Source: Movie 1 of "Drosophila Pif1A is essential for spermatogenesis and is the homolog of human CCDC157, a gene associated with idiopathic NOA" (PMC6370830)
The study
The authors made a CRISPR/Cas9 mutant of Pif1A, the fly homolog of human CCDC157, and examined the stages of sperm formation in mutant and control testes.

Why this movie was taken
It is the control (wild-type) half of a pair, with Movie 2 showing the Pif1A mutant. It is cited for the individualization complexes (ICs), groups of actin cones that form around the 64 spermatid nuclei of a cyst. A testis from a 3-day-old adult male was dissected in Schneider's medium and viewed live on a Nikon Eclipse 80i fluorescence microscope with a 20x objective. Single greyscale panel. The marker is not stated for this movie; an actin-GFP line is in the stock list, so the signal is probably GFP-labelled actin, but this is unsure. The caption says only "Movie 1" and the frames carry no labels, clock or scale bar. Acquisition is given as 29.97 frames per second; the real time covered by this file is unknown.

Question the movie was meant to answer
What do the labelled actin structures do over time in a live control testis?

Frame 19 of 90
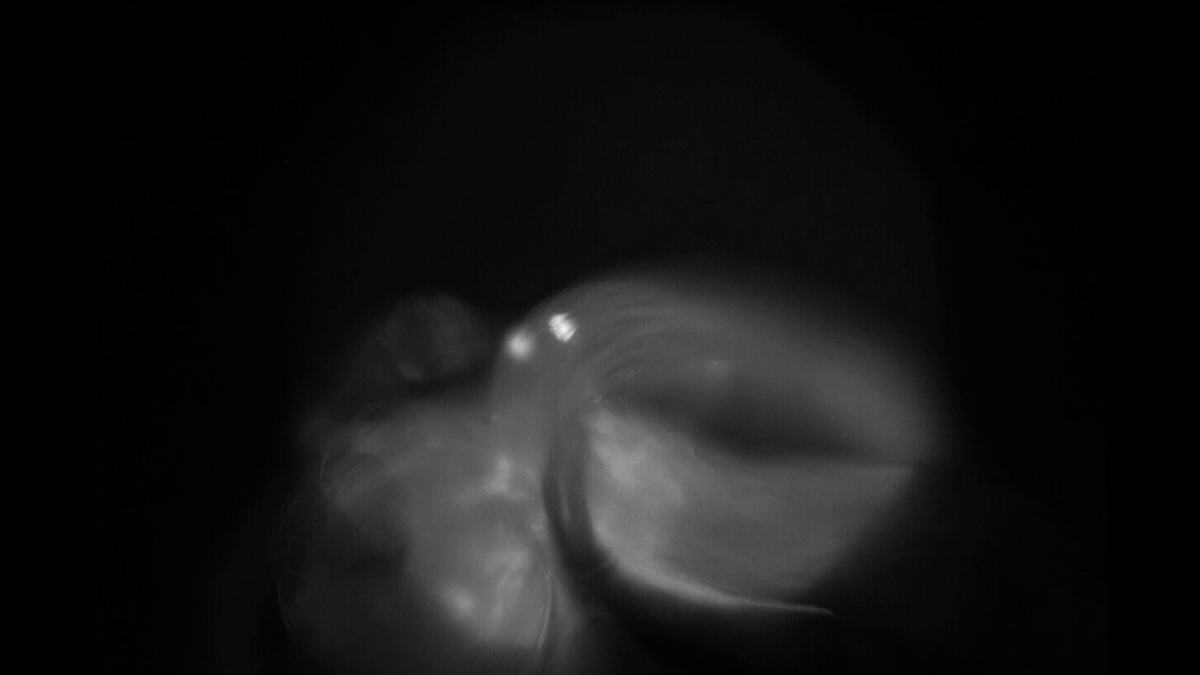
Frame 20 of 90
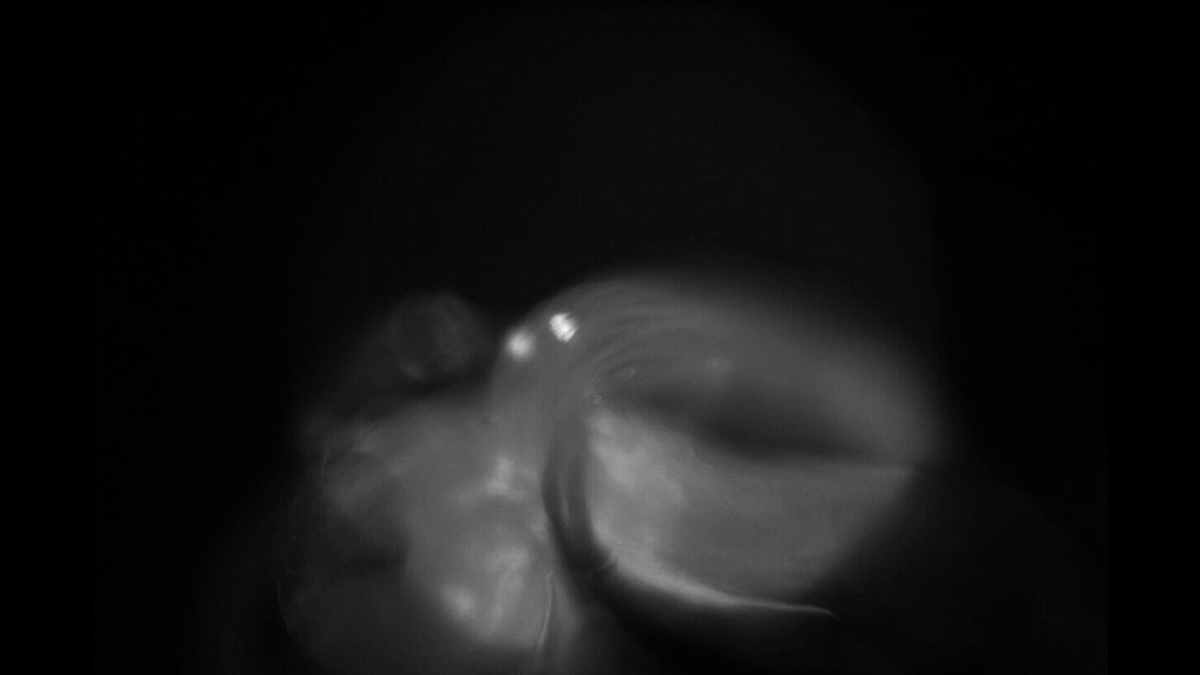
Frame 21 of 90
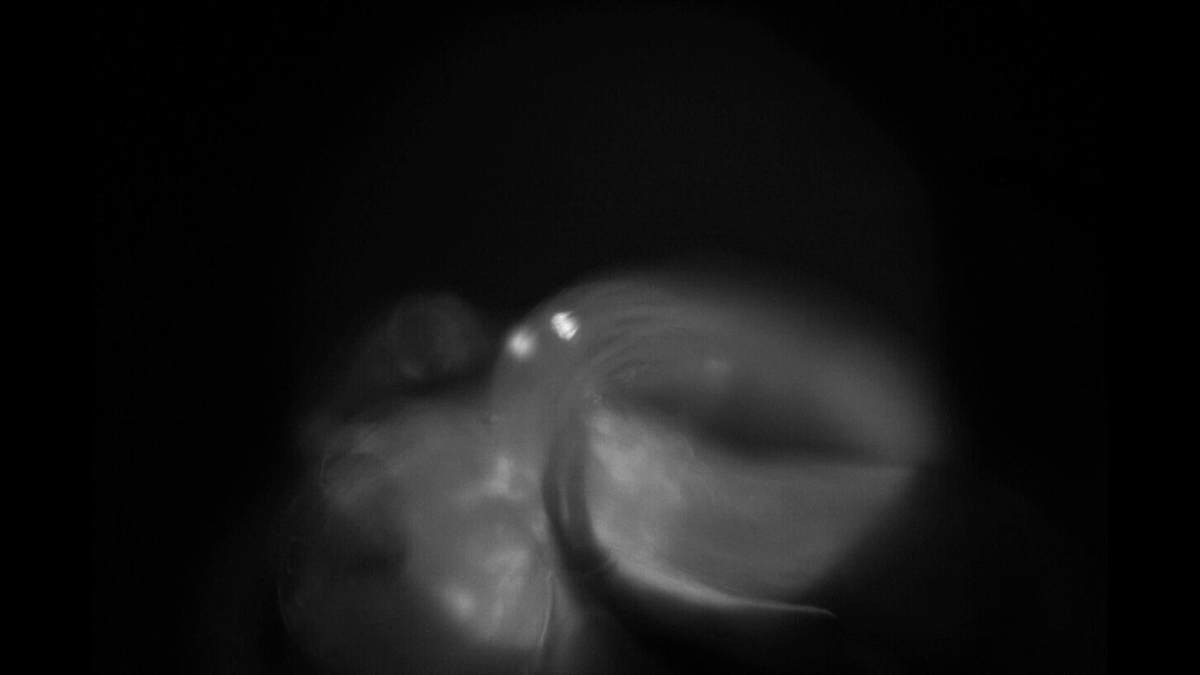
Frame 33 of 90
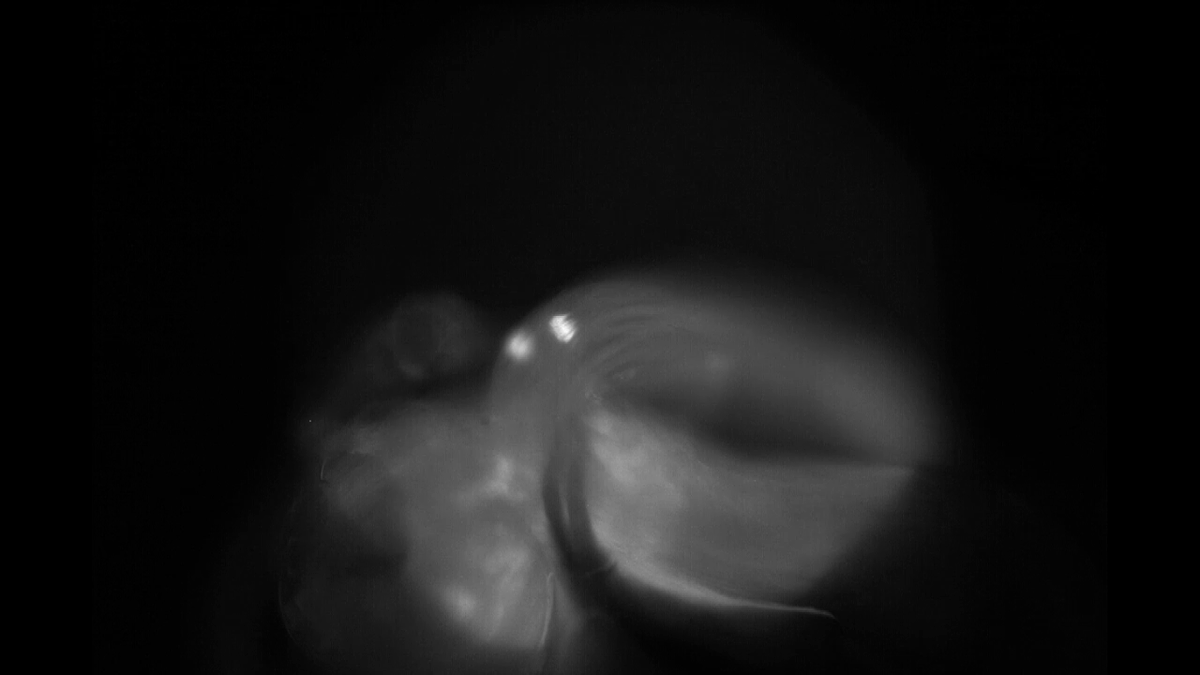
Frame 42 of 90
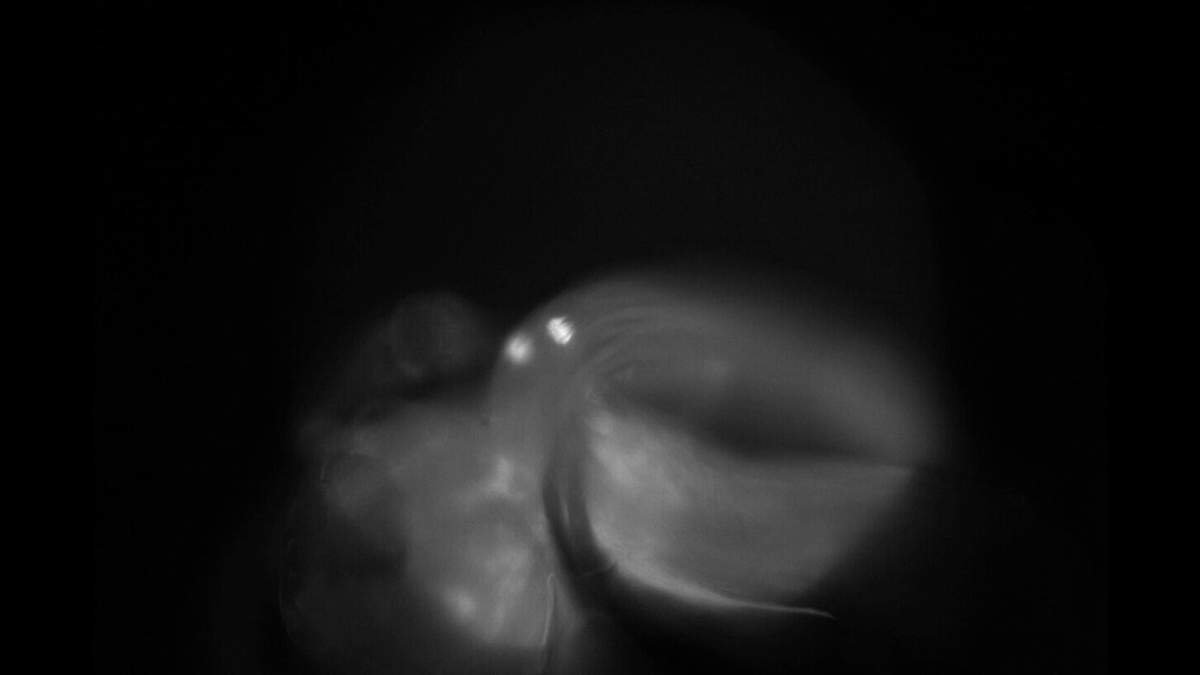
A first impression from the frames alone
ICs of two cysts reverse in step with the contents of another limb. Seen: both clusters go forward and back in the same frames (around 13-15, 20-21, 41-43, 56-59, 68-73, 85-88). Inner-limb texture slides along its own axis in the same rhythm, while the outer-edge speck hardly follows. Known: each IC is driven by actin in its own cyst, so joint retreats are not expected of cone travel. Inference: most short-term movement is passive, probably sheath contraction or pressure in the lumen, so a moving actin cluster in a live testis is not by itself evidence of individualization. A useful unresolved detail is whether the inner limb slides in the same sense along the tube, as one continuous column would, or only in a direction set by tissue deformation.

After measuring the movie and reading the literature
Fly testis contents slosh, carrying actin clusters along
In one film of a live fly testis, two bright clusters thought to be sperm-separating actin machinery jerk back together 14 times, and the contents of a neighbouring stretch of tube usually jerk with them, so the short-term motion is probably passive sloshing and not the machinery's own travel.

Two tests limit this report. The cause cannot be tested: nothing labels muscle or tails, and the movie has no clock or scale. And the texture right beside the actin clusters, which should slide with them if they are carried, did not: 8 of 14 and 6 of 14 joint back-steps, both chance level.

The first reader's main observation still stands. In this one control testis, two presumed individualization complexes (ICs) advance about 18-20 px and step back together 14 times, with 12 further back-steps in one cluster only. Their steps correlate at 0.91, with no lag. Five of the six named windows contain a joint back-step; at frames 85-88 only the left centroid retreats. The middle of the neighbouring inner limb moves backward in 14 of 14 joint back-steps, the left part in 13 (tied with the best shifted match) and the right part in 11 (within chance). The outer speck, dark tube and left tissue stay within chance, and injected motion was recovered in those regions. Stage drift is therefore unlikely, and registering to the speck does not remove the reversals.

Does the inner limb slide in the same sense along the tube? Upper-limb striae move left (12 of 14, null maximum 11), clusters left and down, inner limb right. That is one sense around a U-bend, whose hidden path I infer. Because the texture between these regions looks still, a continuous column is plausible but not shown. A stationary sheath over moving contents, or deformation of the bend, could each explain it.

The mutant movie repeats the joint motion. Seven clusters give r of at least 0.50 in 21 of 21 pairs in frames 46-119, but only 12 of 21 pairs exceed 0.5 in frames 1-25; a droplet and a wrinkle do not follow. Since the paper reports limited IC movement there, joint stepping does not by itself show cone travel.

The slow advance is undecided. Two inner-limb segments cover 0.47-0.69 of the clusters' net shift, below their fast coupling; two others show almost none. Active travel may contribute.

The source paper does not report this in the text, Figs 4-6 or supplement passages read. Its fixed counts in Fig. 5e are unaffected. The likely cause is known: PMC8689351 reports strong testis muscle movement in supplemented Schneider's medium and least in PBS. New here is only the measurement on this movie pair, and a caution: neither movie alone demonstrates cone travel.

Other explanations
1. Stage drift: about 0.03. Against: reference structures do not follow, and the limbs move in opposite image directions. A slow common 3-6 px downward drift exists.
2. Active travel causing the joint reversals: about 0.04. Against: inner limb follows 14/14; recurs in the mutant. For: adjacent texture is still, and 12 back-steps beyond 0.4 px were in one cluster only. Active travel adding to slow net advance: about 0.4; net ratio is below fast gain.
3. Elastic deformation of the bend without axial sliding: about 0.2. For: still texture beside ICs, falling amplitude toward the right end and lower edge. Against: same sense at striae, ICs and inner limb, with the outline speck still.
4. Focus or compression: about 0.02. Spots keep area and peak within about 20%.
5. External flow or coverslip pressure instead of muscle: about 0.15; not separable here.

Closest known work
PMC8689351 (opened), nearest: live intact fly testis protocol. Same: muscle peristalsis in supplemented insect medium disturbs actin imaging; PBS least. Left as new: only the measurement that in this movie pair clusters step jointly, in step with another limb in the control.
PMC4725342 (opened): smooth-like muscles surround the testis; anatomy.
PMC8950383 (opened): independent Pif1A mutant, cones form but do not move; imaged mainly by staining and EM in the passages read.
PMC3154908 (opened): cone structure.
PMC7840184 (abstract only): mouse peritubular contractions drive luminal sperm.

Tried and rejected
Low-texture template tracks were noisy. Unmasked dense flow leaked IC motion around the clusters, so masked boxes replaced it. In a check the direction was fitted to the signal, which favoured r; with direction fixed in advance, right-of-IC_R fell from 0.45 to 0.11, so that box is no longer counted as support. A check failed and was rerun as a check. The inner-of-ICs 60-135 kymograph track locks to a false zero. Adding the fast jitter to the slow path improved coherence beyond the shifted maximum in three of six kymograph segments only: inner limb 80-140, 140-200 and 200-280. Raw mutant correlations were replaced by drift-removed ones. No lag beyond zero found; resolution one frame. Speeds not computed, scale and clock missing.

